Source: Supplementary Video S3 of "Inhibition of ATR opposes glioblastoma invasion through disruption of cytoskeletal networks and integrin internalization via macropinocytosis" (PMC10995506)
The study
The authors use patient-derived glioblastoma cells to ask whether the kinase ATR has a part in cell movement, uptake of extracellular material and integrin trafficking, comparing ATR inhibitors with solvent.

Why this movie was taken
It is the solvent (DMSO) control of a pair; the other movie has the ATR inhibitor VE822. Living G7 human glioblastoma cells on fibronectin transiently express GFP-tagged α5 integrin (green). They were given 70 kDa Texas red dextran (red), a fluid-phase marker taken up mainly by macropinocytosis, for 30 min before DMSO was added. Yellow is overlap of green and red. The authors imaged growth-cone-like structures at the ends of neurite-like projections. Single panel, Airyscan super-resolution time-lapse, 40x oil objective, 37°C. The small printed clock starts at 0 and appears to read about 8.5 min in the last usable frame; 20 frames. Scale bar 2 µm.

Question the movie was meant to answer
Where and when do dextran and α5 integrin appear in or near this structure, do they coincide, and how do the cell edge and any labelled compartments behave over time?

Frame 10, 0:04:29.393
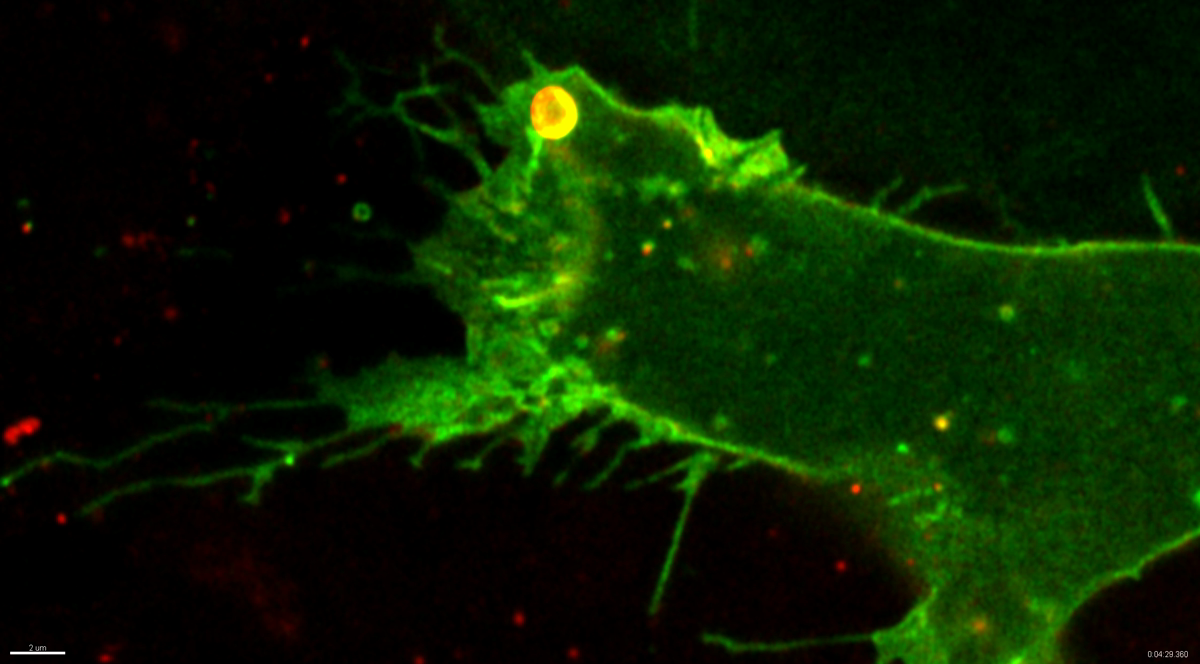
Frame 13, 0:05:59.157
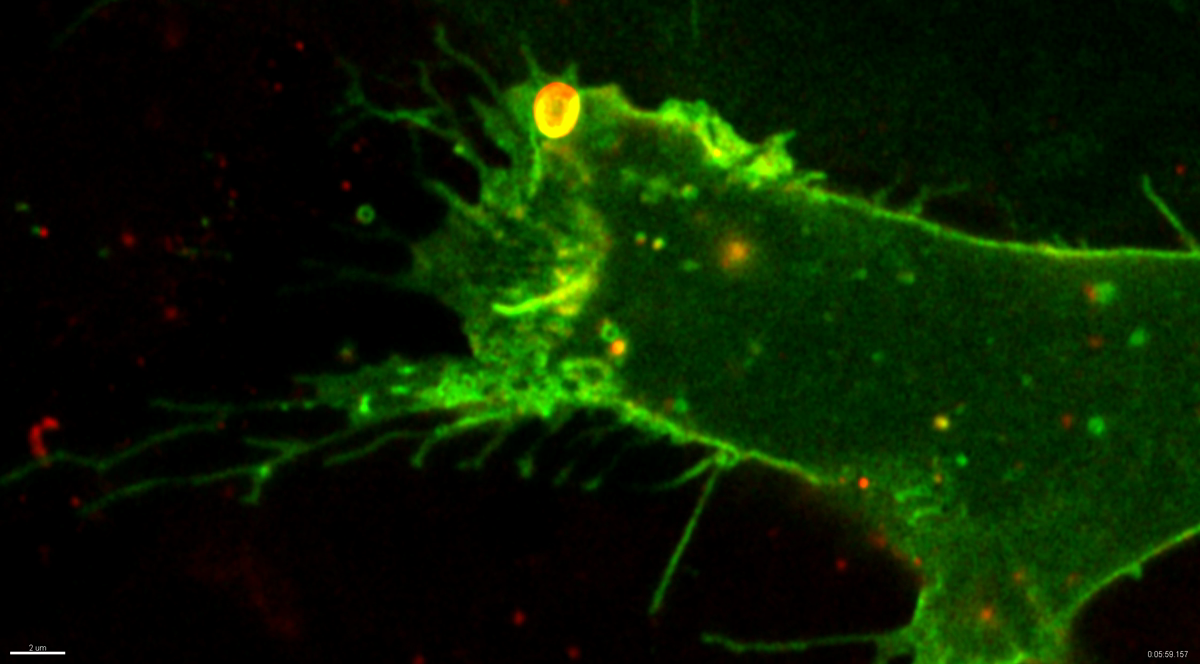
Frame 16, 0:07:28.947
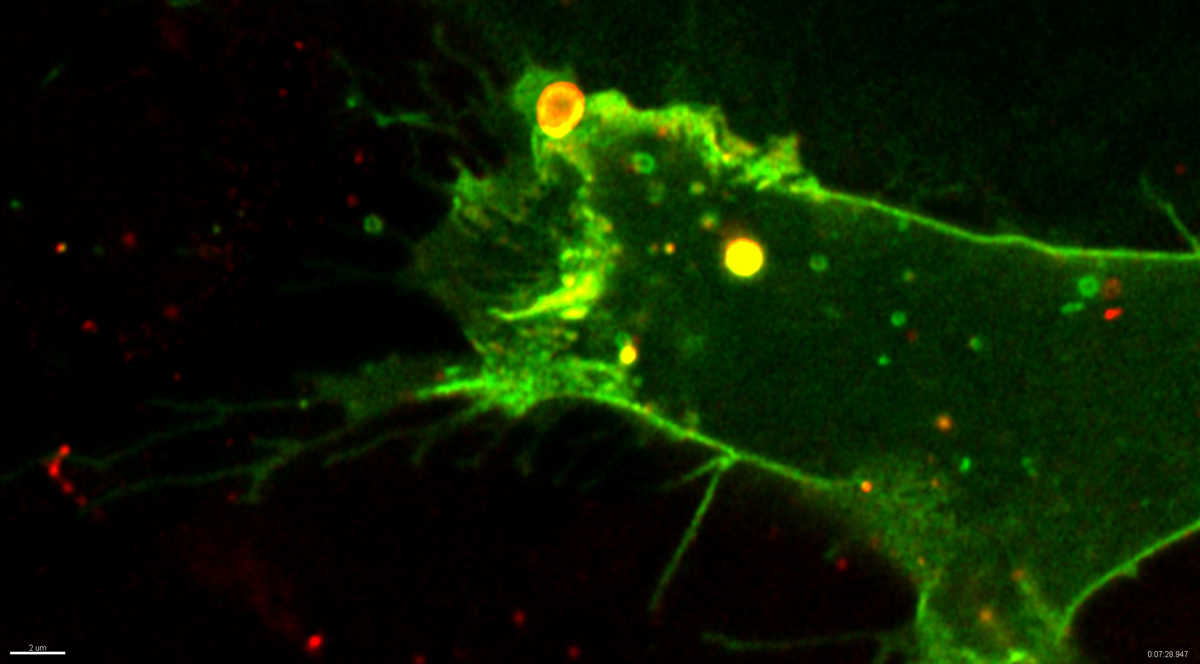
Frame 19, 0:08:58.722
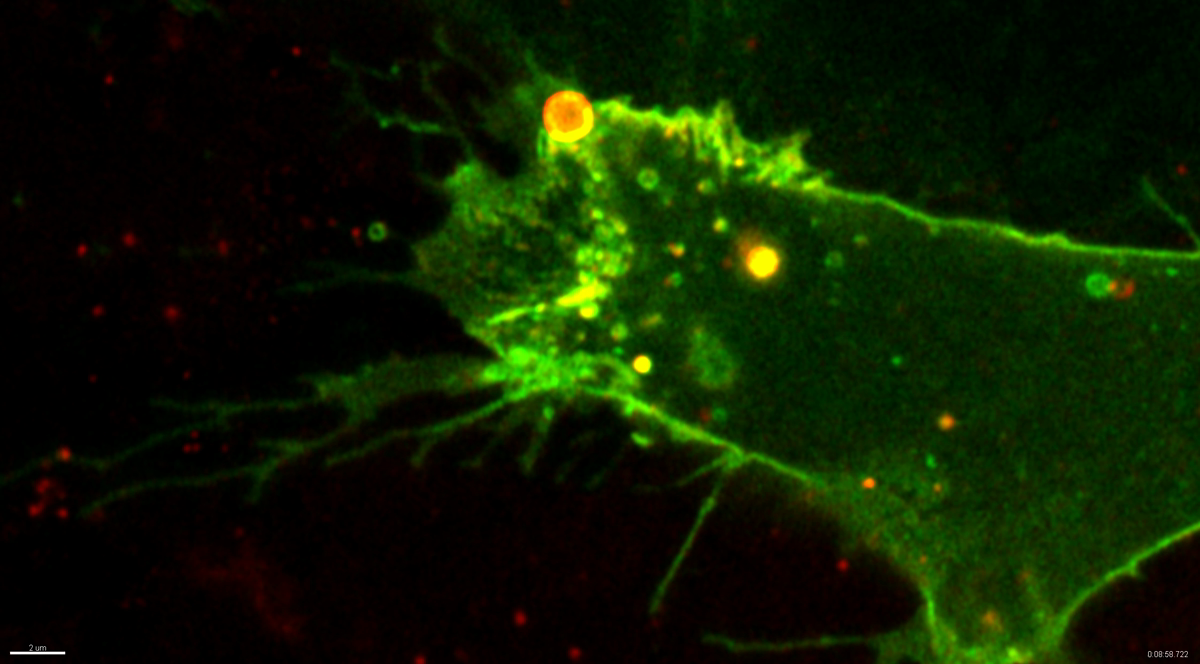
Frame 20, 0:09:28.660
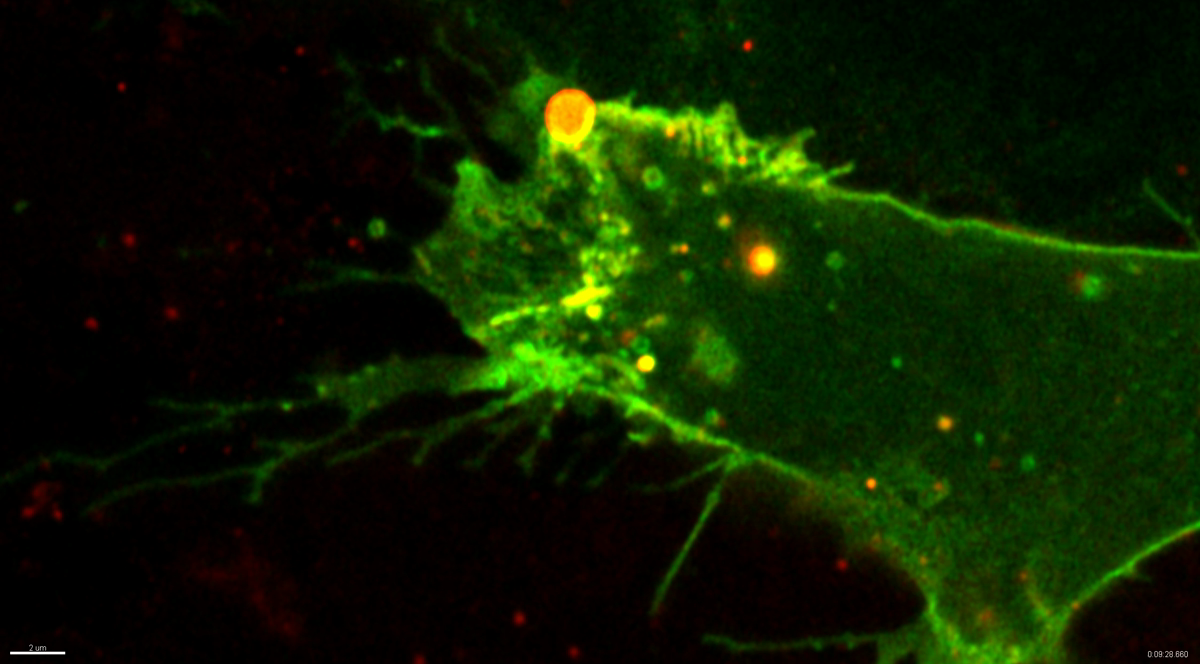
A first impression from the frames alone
A dextran-only punctum appears to gain α5 after repeated contact with an α5-rimmed vesicle. Seen: at frame 8 a dextran punctum lies beside a separate α5 ring. The dextran signal is a haze at frames 10 to 12, dextran-dominated and compact at frame 13, then carries strong signal in both channels from frame 16. An α5-rimmed vesicle touches it on and off until then and lies apart, looking fainter, from frame 17. Inference: brief fusion or kiss-and-run contact could move integrin onto an older fluid-filled endosome. Identity across frames is uncertain at 30 s spacing, and a focus change could alter the channel balance.

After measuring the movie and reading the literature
Apparent integrin handover fits focus and timing
In one cell, a bright compartment that seemed to take an adhesion receptor from a neighbouring vesicle changed much as two other compartments did, and movement through the focal plane fits better than a transfer, although this could not be tested without a z-stack.

The first reader saw a dextran-only dot touch an α5-rimmed vesicle and become double-labelled. The double-labelled compartment is real. Its history is not as described. This is one candidate event in one cell, and the decisive tests (z-stack, unsaturated data, channel order) are not available, so cause is inferred.

Identity. In frame 8 the sharp red punctum and a faint haze are separate, and both haze and punctum remain in frames 9-10. The bright compartment grows from the haze. In frames 5-7 a green ring with red in or beside it sits at the punctum's site. Red and green images of moving vesicles do not coincide in this movie: 62 of 81 links (77%) place red toward the green object's previous position, against 51% of 94 toward its next one. Red was probably recorded first. A dextran dot beside an α5 ring can therefore be one vesicle caught twice; for the frame 8 pair this is untested.

Colour change. The compartment is sharp, blurred, then sharp over frames 11-13, and later rises in both channels. In the mostly unclipped rim facing away from the neighbour, green/red averages 0.74 in frames 11-13 and 0.80 in 14-20, with large scatter and a low first value of 0.39. The whole-aperture ratio does rise, from 0.40-0.45 to 0.65-0.84, which favours the first reader but is inflated by red clipping. The neighbour shows no loss in frames 17-19, though it reads lower in frame 20.

Comparison bodies. All 3 of 3 bright bodies followed show orange and yellow stages. The second turns from orange haze to saturated yellow in frames 13-15 with no ring touching it in 12-14, but a ring overlapped its haze in frame 9, so it is an imperfect control. In its frame 14 green even leads red. The third fades from yellow to orange to nothing in frames 1-4 and returns orange only. Movement through the focal plane fits all three better than transfer, but does not prove it.

Source and literature. Figure 4D(ii) arrows this compartment as a dextran-positive macropinosome and Figure S4B shows it in separate channels. The passages read claim no transfer. Membrane visible in red means cross-talk may add to the overlap. Kiss-and-run cargo exchange between endosomes is already published (PMC9359993).

Verdict: late double-positive compartment confirmed; dextran-only origin not confirmed; integrin transfer not supported, with about 5% left for it.

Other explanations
1. α5 transfer from the ring by kiss-and-run or fusion, about 5%. For: ring 10-17 px away in frames 14-16 as green brightens; aperture G/R rises; ring is fainter (53) in frame 20. Against: red rises too; no step in annulus G/R; no measured donor loss in 17-19; B changes with no ring touching in 12-14, though one overlapped in frame 9.
2. A matures by unseen fusions, or condenses, while staying in plane, about 9%. For: both channels rise. Against: frame 12 blur, and C fading out with the opposite order.
3. Cross-talk or autofluorescence as the main source of overlap, about 6%; likelier as a contributor. For: membrane shows in the red channel at about 0.3 of green and in Figure S4B; the late body is a filled green disc, not a rim. Against: red and green positions differ in frames 11, 14 and 15. No single-label control exists to test it.
4. Global focus or gain change as sole cause: disfavoured, since cytoplasmic green stays at 36-49 without trend and A, B and C change at different frames.

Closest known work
Nearest opened: PMC9359993 (passages): kiss-and-run of Rab5 vesicles with sorting endosomes, with single-vesicle fluorescence gain or loss during contact, in worms and HeLa cells. Same: the process proposed. Differs: Rab-marked endosomes and transferrin-receptor cargo, not α5 or dextran macropinosomes. What is left as new if the claim were true: only the cargo, compartment and cell type; nothing new is shown here.
PMC10995506 (source, opened): the compartment shown as α5/dextran positive; no transfer claimed.
PMC8236918 (opened, passages): CYRI-A on dextran-positive macropinosomes and α5β1 trafficking; no vesicle-to-vesicle transfer in the passages read.
PMC8186482 (abstract only): kiss-and-run and full fusion of late endocytic organelles in HeLa.
PMC13143211 (abstract only): early macropinosomes fuse with phagosomes.

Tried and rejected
Whole-aperture and peak G/R: it rises for A, but red clips in the core, so it is reported and not relied on. Large-search peak finding for B: jumped to neighbours, positions not used. Cross-correlation of channels on membrane: shifts up to 1.2 px without consistent direction, so fixed misregistration does not explain gaps of several pixels. Red-versus-green centroid lag on A alone: too noisy and mixed in sign; replaced by the pooled direction test. Ring flux as donor loss: identity uncertain (16-40 px jumps), frame 14 contaminated by A; no loss in 17-19 but a lower value in 20. Not run: ring-to-B and ring-to-C distances by measurement (judged by eye), per-frame clustering of the direction test, and a transfer search in S4.

